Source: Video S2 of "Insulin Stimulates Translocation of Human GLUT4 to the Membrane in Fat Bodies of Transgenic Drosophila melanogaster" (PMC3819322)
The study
The authors express human GLUT4, a mammalian sugar transporter, in the fat body of transgenic Drosophila larvae and ask whether fly fat cells regulate its trafficking in response to insulin, and whether larval diet matters.

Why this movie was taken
It is the insulin-treated member of a pair; Video S1 is the basal condition. Live fat body was dissected from third-instar larvae (c564-GAL4 driving UAS-HA-GLUT4-GFP) reared on sugar-restricted food (no added molasses) and given human insulin (0.1 U/ml). Recordings were made 5, 10 and 15 min after insulin; which one this is is not stated. Single greyscale panel: brightness is GLUT4-GFP, imaged by TIRF, which lights only a thin layer (about 110 nm deep) near the plasma membrane. These cells are packed with lipid droplets, which are not labelled. The view is a 4x magnified region. 61 frames, 1 s apart, about 60 s; no printed clock. Scale bar 3 µm.

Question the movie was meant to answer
How do GLUT4-GFP particles near the plasma membrane behave over one minute in insulin-treated fat cells: do they move, how many, how far and along what paths?

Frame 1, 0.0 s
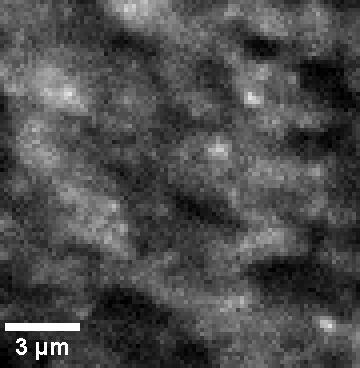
These fat body cells, the fly's counterpart of our adipose and liver cells, carry a mammalian transporter, GLUT4-GFP, and the experiment asks whether their own machinery can move it on insulin's command. In mammalian adipocytes, GLUT4 cycles between internal storage vesicles and the plasma membrane. Insulin acts through PI3K and Akt to relieve the Rab-GAP AS160, so vesicles reach, dock and fuse at the surface, raising glucose uptake. Flies have a conserved insulin receptor-PI3K-Akt pathway, so human insulin could plausibly engage it here, in larvae raised on restricted sugar.

Insulin has already been acting for minutes, so this is a stimulated cell rather than the start of a response. GLUT4 is already in the thin cortical layer, unevenly: a few compact spots about half a micrometre across, consistent with single vesicles or small clusters near the diffraction limit, stand out from broader, dimmer patches several micrometres long. Those patches could be transporter in the membrane, or crowded vesicles beneath it. The dark gaps are probably where lipid droplets press against the cortex and exclude vesicles, or where the membrane lifts out of the TIRF layer. One frame cannot show which spots are tethered, travelling or fusing.

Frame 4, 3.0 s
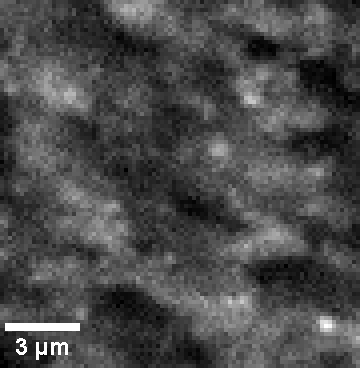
The brightest GLUT4 particles are being held at the cortex, but a fainter one is already travelling along it. The three most distinct spots stay within about 0.2 µm of their starting positions through 3 s. A small vesicle free in cytoplasm would be expected to wander several times that far, so these are probably tethered or docked vesicles. Insulin promotes that state in rat adipocytes [PMC10600063], but static GLUT4 clusters already in the membrane, or larger endosomes wedged between lipid droplets, would look the same. Meanwhile a faint spot leaves the lower right tip of the upper-left patch and moves about 1.2 µm into the dim cortex, always in the same direction, at roughly 0.4 µm/s. It is probably a vesicle carried on a track, although three steps are few. No particle brightens sharply and spreads outward, so no fusion is evident.

The patches on the upper left fade by 3 s, but the dim cortex between them fades by a similar fraction. A flicker in illumination or depth across this whole area is therefore likelier than loss of transporter. The dark gaps barely shift, fitting bulky, slow obstacles such as lipid droplets.

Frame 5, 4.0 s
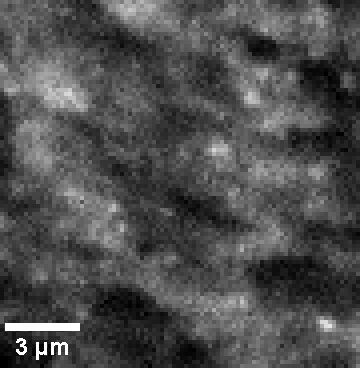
The GLUT4 pools under the left cortex regain the brightness they lost at 3 s, so nothing new need have been delivered. The two upper patches and the dim cortex between them rise together by about a fifth, to roughly their level at 0 s. A change shared by pools and dim cortex alike fits flicker in illumination or depth over the whole area. Fusion should instead begin as a point flash and spread, and here the rise is broad from the start. The recovery also argues against bleaching as the cause of the earlier fade.

A second faint GLUT4 particle may be setting off. It lay in the dim cortex above the central tethered particle and scarcely moved over the first two seconds. It then shifts about 0.3 µm by 3 s and another 0.6 µm by 4 s, towards the patch beneath the upper-right tethered particle. Two steps in one direction hint at transport but could be chance. The three compact bright particles still hold their places, which fits tethering but does not prove it.

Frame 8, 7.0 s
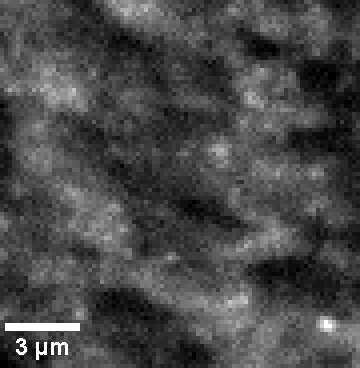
The faint GLUT4 particle that set off at 2-4 s keeps going, so it is probably being transported rather than jittering. Between 4 and 7 s it advances about 0.9 µm more, passing between the central and upper-right tethered particles, with every step in roughly the same direction. It has now covered nearly 2 µm in five seconds. A motor pulling a vesicle along a cytoskeletal track would move like this, and diffusion would be expected to double back. The earlier traveller from the upper-left patch behaves differently: it goes about 0.5 µm further and comes to rest by 5 s, perhaps caught by a tether.

The three brightest particles remain within about 0.2 µm of their places for 7 s, which strengthens the case for tethering, although immobile surface clusters still fit. The left patches dim again by 7 s together with the cortex between them, another passing flicker in illumination or depth. Beside the dark gap at lower left, a faint spot keeps its place with no clear gain. No particle flashes and spreads as a fusing vesicle would.

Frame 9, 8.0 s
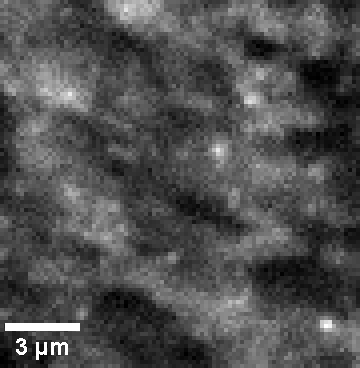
The travelling GLUT4 particle takes another step, about 0.4 µm within the second, and reaches the near edge of the patch beneath the upper-right tethered particle. Its direction is unchanged, so it still behaves like a vesicle on a track. It dims slightly as it enters the brighter pool, where it is harder to see.

Two of the tethered GLUT4 particles, in the centre and upper right of this cortex, become brighter and more compact without leaving their places. The dim cortex and the left patches brighten too, undoing the dip at 7 s, so a shared flicker in illumination or depth explains this better than two vesicles docking independently. Fusion is not supported, because the signal tightens into a peak instead of spreading outward. The third bright particle, at lower right, also stays in place. The faint spot by the lower-left gap is unchanged. After 8 s two behaviours coexist: several particles are held, and at least one is moving steadily.

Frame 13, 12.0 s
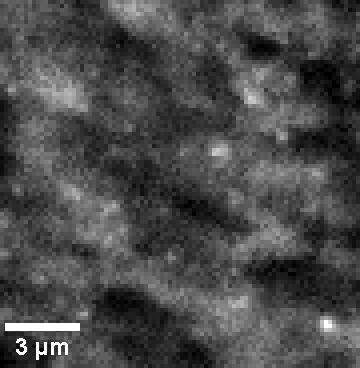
A GLUT4 vesicle completes a long run and joins another at the edge of the dark gap. From 8 s the travelling particle moves 0.3-0.5 µm each second along the lower edge of the patch. At 11 s it reaches the left end of the gap, where a dimmer GLUT4 spot had sat since the start. Since 2 s it has covered about 3.5 µm on a nearly straight path, at close to 0.4 µm/s. Nine successive steps in one general direction fit a motor on a track far better than diffusion. In 3T3-L1 adipocytes, long lateral movements of GLUT4-type vesicles could not be detected once microtubules were removed [PMC3423385], so a microtubule is the likely track here, though none is labelled.

At 11-12 s the joint spot is well above one and a half times as bright as the resident alone, so two vesicles probably lie too close to separate. Whether their membranes have fused with each other cannot be seen. The spot stays compact, so release into the plasma membrane is not evident. The three bright particles hold their sites, with small flicker.

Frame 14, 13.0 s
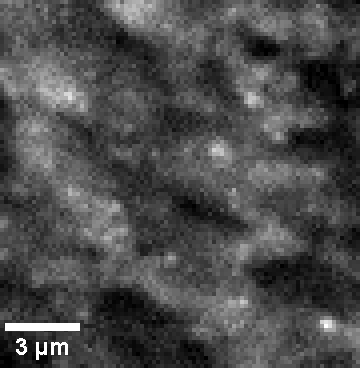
The two GLUT4 vesicles that met beside the dark gap are still together and as bright as at 12 s, a pause of about two seconds so far. Their joint spot stays compact and shifts by less than 0.2 µm, within the jitter of the tethered particles. Such a pause would fit a vesicle halted at the end of its track, or held by the same tether as its neighbour.

The patches under the left cortex brighten together within the second, with their outlines kept. The dim cortex between them and the bright patch at the upper edge rise as well, as at 4 and 8 s. These repeated shared changes are therefore best read as flicker in illumination or depth, not as insulin-driven movement of GLUT4 towards the membrane. At the far left edge a compact spot gives way to a short streak, but its surroundings brighten too, so this is not good evidence of fusion. The three tethered particles hold.

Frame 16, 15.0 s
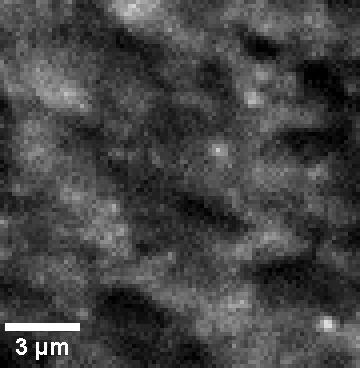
The GLUT4 vesicles that met at the edge of the dark gap leave together, back in the direction the traveller came from. The bright spot shifts about 0.3 µm by 14 s and another 0.5 µm by 15 s, when it is much dimmer and lies off the end of the gap. The site they left falls to half the level it had at the start, so the resident vesicle has gone too. Cargo that reverses along a similar line would fit opposing motors on one track, and in larval fat cells both dynein and kinesins can move vesicles [PMC12563567]. The dimming could mean that the pair also sank slightly from the membrane. The gap looks larger mainly because this light has left its edge; its dark interior does not change. No spreading halo supports fusion.

A further GLUT4 spot, until now still about 1.3 µm to the left of the central particle, also sets off and moves over 1 µm away from it by 15 s. The three tethered particles hold their sites, and the left patches lose their gain from 13 s as the field dims.

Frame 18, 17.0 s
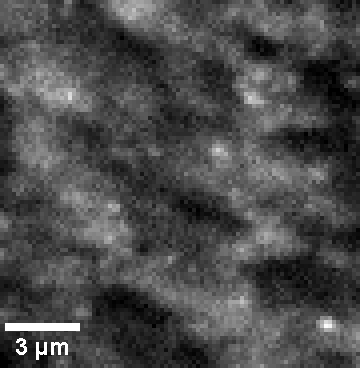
Two travelling GLUT4 particles come to rest, so transport here is a series of runs and stops. The pair that left the dark gap reaches a place about 1.3 µm to the right of the central tethered particle at 16 s and stays there at 17 s. It is dim, which probably means it lies a little deeper in the evanescent field. The other traveller stops at 16-17 s about 2.7 µm to the left of the central particle, after a run of some 1.4 µm in three seconds. Each could have met a tether or simply fallen off its track.

The central particle and the cortex beside it brighten together after the dip at 15 s, along with the left patches, so this is again shared flicker. It keeps a bright core and does not empty into its surroundings, making fusion unlikely. The upper-right particle weakens and stretches slightly at 16 s, then is compact again in nearly the same place, which fits jiggling on a tether or noise. The lower-right particle stays fixed and bright.

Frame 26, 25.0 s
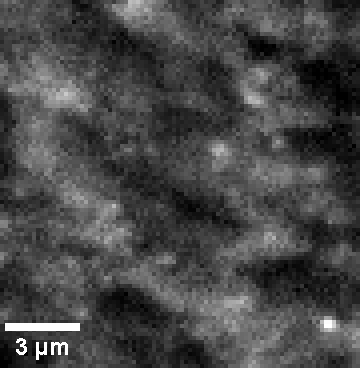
The GLUT4 particle parked to the right of the central tethered one sets off again, back towards the dark gap. It stays within a few tenths of a micrometre until 22 s, a stop of about six seconds. It then moves about 1 µm by 25 s, passing the end of the gap, with each step in the same direction. It brightens severalfold as it goes, so it is probably rising towards the membrane as well as moving along it. Its path runs close to the one by which the pair withdrew, in the opposite direction, as expected of cargo shuttling on one track or bundle. Diffusion would rarely give such a steady series.

Elsewhere, a GLUT4 spot near the upper-right margin drifts about 1 µm between 16 and 21 s, and one near the upper-left corner shifts a similar distance more gradually. Movement is therefore not confined to the edge of this gap. The three tethered particles keep their sites despite flicker, now for 25 s. No particle leaves a spreading halo.

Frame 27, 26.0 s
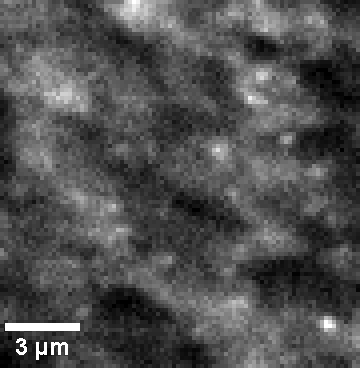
The GLUT4 particle passing the end of the dark gap takes another step of about 0.4 µm in the same direction and becomes brighter. The run has now lasted four seconds, and neither the central tethered particle nor the cell as a whole shifts with it, so this is true lateral movement. Its brightness matches the joint spot at 11-13 s, which suggests that the same two vesicles are travelling together, although a different vesicle nearer the membrane could look alike. The gap margin appears to retreat only because the particle lights it up; the interior beyond is unchanged, so a shifting droplet need not be carrying the vesicle. No spreading halo suggests fusion.

About 1 µm above the upper-right tethered particle, a second GLUT4 spot sharpens in place. Cortex around it and further up brightens too, so shared flicker in illumination or depth is likelier than new docking. The three tethered particles hold their sites.

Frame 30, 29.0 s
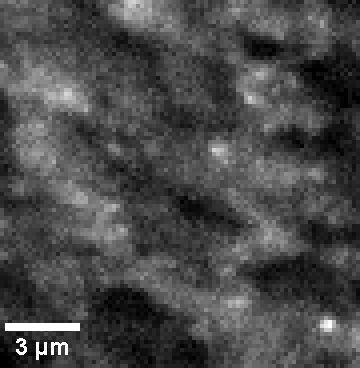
The GLUT4 particle continues its run along the upper margin of the dark gap. It moves a further 1.2 µm or so between 26 and 29 s, one step of 0.3-0.5 µm each second, and stays compact while gradually dimming. The gap itself does not advance. Its margin darkens behind the particle only because the light has moved on. A vesicle following a track past a lipid droplet would look like this, and a vesicle merely pushed by the droplet would not outrun it.

A second run begins far from the gap. At 28 s a GLUT4 spot appears in the dim cortex about 3 µm to the left of the central tethered particle, perhaps splitting from a slowly wandering particle beside it. By 29 s it has moved about 0.7 µm towards the central particle. The three tethered particles hold their sites to 29 s. The central one broadens at 28 s and tightens again, so GLUT4 release is unlikely. The spot above the upper-right particle fades from its 26 s peak, confirming that gain as temporary.

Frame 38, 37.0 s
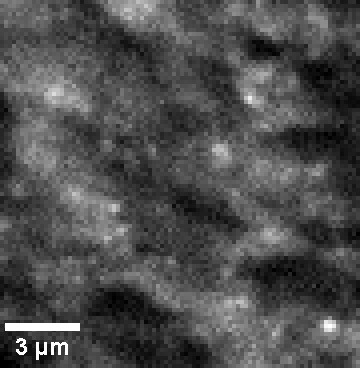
Two GLUT4 runs come to an end, one by fading and one by stopping. The particle beside the dark gap reaches the gap's far end at 30 s, about 2.8 µm from where it set off at 22 s, and fades by 32 s. Its light broadens slightly at 31 s, but too weakly to tell fusion from sinking out of the TIRF layer. The second particle is faster: between 29 and 33 s it crosses about 2.3 µm at nearly 0.6 µm/s. It then halts about 0.8 µm above the central tethered particle and stays there through 37 s. Halting near a held vesicle could reflect a shared tethering site, though one case may be chance.

In the upper-left patch, the brightest point jumps about 0.5 µm to the left at 36-37 s while its old place dims, probably a short hop by one vesicle. In the lower-left patch, small peaks flicker at nearly fixed sites. The three tethered particles have kept their sites for 37 s, so tethering and transport continue side by side.

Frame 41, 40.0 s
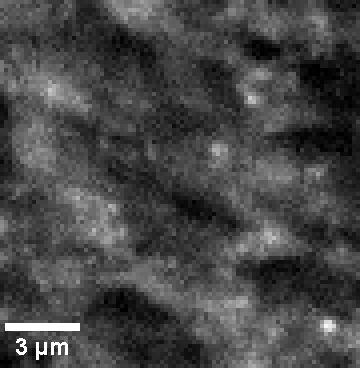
No new GLUT4 run begins in these three seconds, and the particles that travelled earlier are at rest or creeping. The one that halted above the central tethered particle edges about 0.3 µm further from the left, far slower than its run, as a vesicle on a loose tether or in a crowded cortex might. Another, about 4.5 µm to the left of the central particle, stays within a couple of tenths of a micrometre.

The GLUT4 pool in the lower-left patch keeps fluctuating without net delivery or loss. Its small peaks soften by 38-39 s and some re-emerge at 40 s close to where they were, which fits vesicles jiggling in depth, but peaks this small could also be camera noise. The brightest point in the upper-left patch keeps its new site, so its shift at 36-37 s was a hop and not the start of a crawl. The three tethered particles hold their sites, now for 40 s. The central one is dimmer at 40 s, as is most of the upper field.

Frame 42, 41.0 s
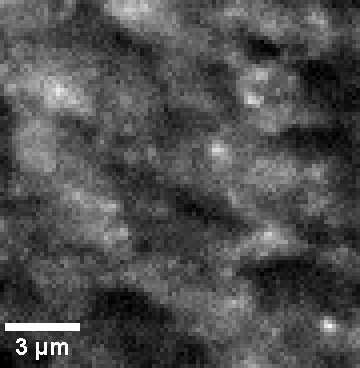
The upper-left GLUT4 pool brightens, but so does most of the upper field, so this is not delivery. The patch, the one below it and the dim cortex to its right all rise within one second, undoing a shared dip at 40 s. Meanwhile the lower-left patch dims a little, and the lower part of the field does not follow. A flicker in illumination or depth that is stronger over the upper field fits this better than insulin-driven movement towards the membrane. The rise is broad from the start, so it gives no support for fusion.

The patch's brightest point now lies about 0.3 µm to the right, reversing part of the hop I noted at 36-37 s. One vesicle jittering, or two neighbours taking turns as the brightest, would explain this. The particle above the central tethered one creeps on by about 0.2 µm, and the one waiting further left has not moved. The three tethered particles hold their sites, the central one brighter with the rest of the field.

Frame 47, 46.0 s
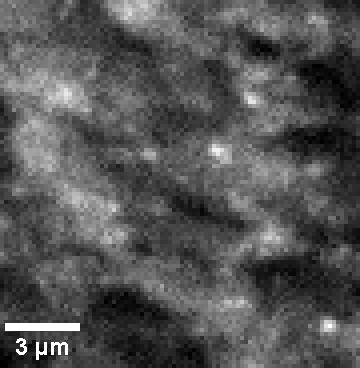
A third long GLUT4 run is under way, through cortex that had looked quiet. The particle waiting about 4.5 µm to the left of the central tethered one starts to move at 42 s and travels towards it, with most steps 0.35-0.5 µm per second. By 46 s it has covered about 1.8 µm and reaches the faint spot that has stayed about 2.7 µm to the left of the central particle since 16 s. That spot becomes clearly brighter because the two now overlap, so this is an arrival along the cortex rather than a vesicle settling from below. The pace matches the earlier runs, again suggesting motor transport.

The left-hand GLUT4 pools rise and fall at 41-46 s with the dim cortex around them, a shared flicker without delivery. The lower-right particle lies outside the part of the field that flickers most. In the upper-left patch the brightest point is back at its original place by 46 s, so its hop was reversible. All three tethered particles hold their sites, with no spreading fusion flash.

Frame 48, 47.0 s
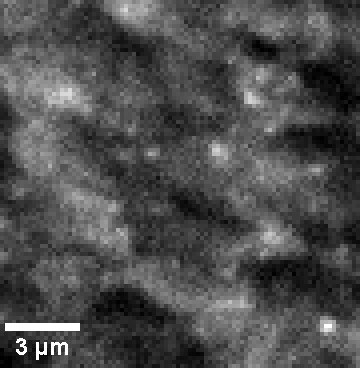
The travelling GLUT4 particle and the held spot to the left of the central particle remain together, moving less than 0.2 µm in the second. Their joint spot stays compact and bright even as the cortex around it dims. A vesicle that pauses where another is already held recalls the meeting beside the dark gap at 11 s. It might mark a shared tether or a crossing of tracks, but one second cannot show whether it will stay.

The upper-left patch and the two below it dim together, with their outlines kept, as does the dim cortex between them. The 46 s gain was therefore the usual shared flicker rather than insulin-driven delivery. The lower-right particle stays bright, so bleaching is not the cause. Near the end of the dark gap, a small spot sharpens at the patch's lower edge. A peak has flickered close to there for much of the recording, and no path leads to it, so a new arrival is not needed. The three tethered particles hold their sites, and no halo suggests fusion.

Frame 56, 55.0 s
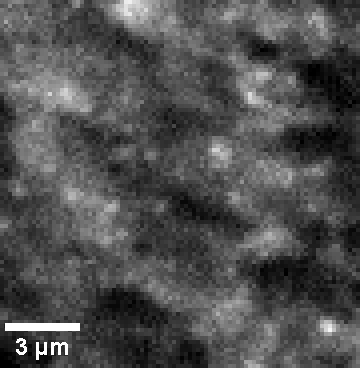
GLUT4 particles are moving in at least three places while others stay held. The traveller that reached the faint spot at 46 s passes on: the joint spot stretches at 48 s, and by 49 s the moving part is about 1 µm beyond, heading for the central tethered particle. It has covered about 2.9 µm since 42 s, at roughly 0.4 µm/s. It grows faint at 50-51 s before reaching the central particle, so its end is uncertain. The held spot stays behind, so this meeting did not bind the two together.

Beside the bright patch at the upper edge of the field, a GLUT4 particle runs about 1.3 µm inward from 47 to 51 s, pauses, and returns by 55 s. Such a reversal fits cargo with opposing motors, or one that changes tracks. At the far left, another particle moves about 0.8 µm between 52 and 55 s, beside a dark area. The three tethered particles keep their sites to 55 s, and a compact peak at the upper end of the lower-left patch also stays put from 51 s. No halo spreads from any of them.

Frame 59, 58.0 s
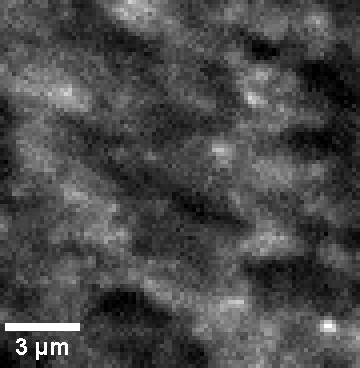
The GLUT4 movements seen at 47-55 s die down as the minute nears its end. The particle that turned round near the upper edge is back close to where it began by 56-57 s, having shuttled rather than been delivered. The one at the far left advances only a little more and slows beside the dark area, perhaps caught there.

The held particles remain held. The three tethered ones are within about 0.2 µm of their sites at 58 s, and the faint spot to the left of the central one also persists in place. The particle that halted above the central one at 33 s has crept about 1 µm in 25 s but is still near. The left-hand GLUT4 pools dim by 58 s with the rest of the upper field, again without net delivery.

Below the lower-right dark gap, a short GLUT4 streak, nearly 1 µm long, sharpens at the patch's edge by 58 s. It could be a vesicle or tubule nearing the membrane, or neighbouring vesicles brightening together; no path leads to it, so directed transport is unproven there.

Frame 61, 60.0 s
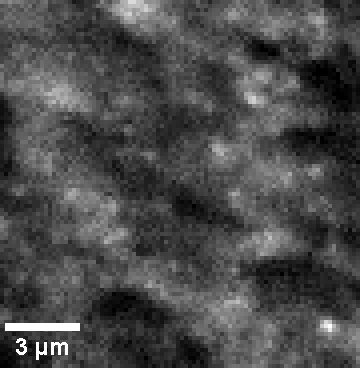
The minute ends with GLUT4 particles in two states: some held for the whole recording, others moved along the cortex in runs and stops. All three tethered particles remain within about 0.2 µm of their sites, only flickering in brightness. The short streak by the lower-right dark gap holds its place at 59 s, then weakens and breaks up by 60 s without travelling or leaving a halo. A brief change in depth therefore fits better than transport or fusion. To the right of the central particle, two small GLUT4 spots sharpen in place at 60 s, too late to tell docking from flicker.

Over the whole minute, at least four runs reached about 3 µm, at roughly 0.35-0.6 µm/s, and shorter runs, reversals and hops of 0.5-1.7 µm occurred elsewhere. Steady, nearly straight movement in both directions points to motors, probably on microtubules, although no track is labelled. Several runs ended in stops and none in a clear fusion, but events faster than the 1 s interval could have been missed. Whether insulin promotes this movement needs the basal recording.

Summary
These larval fat cells carry human GLUT4-GFP. In mammalian adipocytes, insulin acts through PI3K-Akt and AS160 to let GLUT4 vesicles dock and fuse at the surface; whether fly machinery does the same is being tested here. Insulin had already been acting for minutes, so the movie samples a stimulated state rather than its onset.

GLUT4 particles show two behaviours. Three bright ones kept their sites within about 0.2 µm from 0 to 60 s, so they are probably tethered vesicles, though stable membrane clusters would look the same. Other, mostly fainter ones made nearly straight runs along the cortex at about 0.35-0.6 µm/s, stopped, and sometimes reversed. Such steady runs fit motor transport. In 3T3-L1 adipocytes, long lateral movements of these vesicles could not be detected without microtubules and rarely preceded fusion [PMC3423385]. Broad GLUT4 pools rose and fell together with the dim cortex between them, probably flicker in illumination or depth, not delivery. No clear fusion appeared, but 1 s sampling could miss one.

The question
Yes, particles move, alongside many that do not. At least four runs reached about 3 µm: 3.5 µm at 2-11 s, 2.8 µm at 22-30 s, 3.0 µm at 28-33 s and 2.9 µm at 42-49 s. Shorter ones include 1.7 µm at 0-5 s, 1.4 µm twice at 13-16 s, and 1.3 µm out and back at 47-55 s. Paths were nearly straight, went both ways, and mostly lay in one band across the middle of the view. Some particles only crept or hopped about 0.5-1 µm. Crowded pools prevent a firm count of all particles.

The basal recording (Video S1) is much quieter. Measured the same way, ten tracks here spanned at least 1.3 µm and none there did; chance linking could account for one to three of the ten. One faint particle in the basal movie does seem to move about 2.4 µm in 14 s. This agrees with insulin promoting movement, but it is one dimmer region against one brighter one, so it cannot establish the effect alone.

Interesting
1. A vesicle ran 3.5 µm to the edge of a dark gap, met a resident vesicle at 11 s, and both withdrew together at 14-16 s. After a stop of about six seconds, a particle as bright as the pair ran out along the same gap at 22-30 s. Shared motors on one track, or fusion of the two vesicles with each other, could explain this. Confidence is high for the movement and moderate for the same pair returning. Test: two-colour TIRF with labelled microtubules, faster frames, and brief microtubule depolymerisation.

2. Meetings differed: the pair at 11 s left together, whereas the traveller at 46 s passed the held spot and went on. Held vesicles may differ in how firmly they are tethered, or the second meeting was only a crossing. Confidence is low. Test: photoactivate single vesicles and follow them through such meetings.

3. Insulin halts mobile vesicles in rat adipocytes, and GLUT4 vesicles there already move along the membrane without it [PMC10600063]. Here long runs persist under insulin and are scarcer in the basal movie. Fly cells may respond mainly by mobilising vesicles to cortical tracks, with fusion limiting. Confidence is low. Test: image one cell before and after insulin, with a pH-sensitive GLUT4 reporter for fusion.

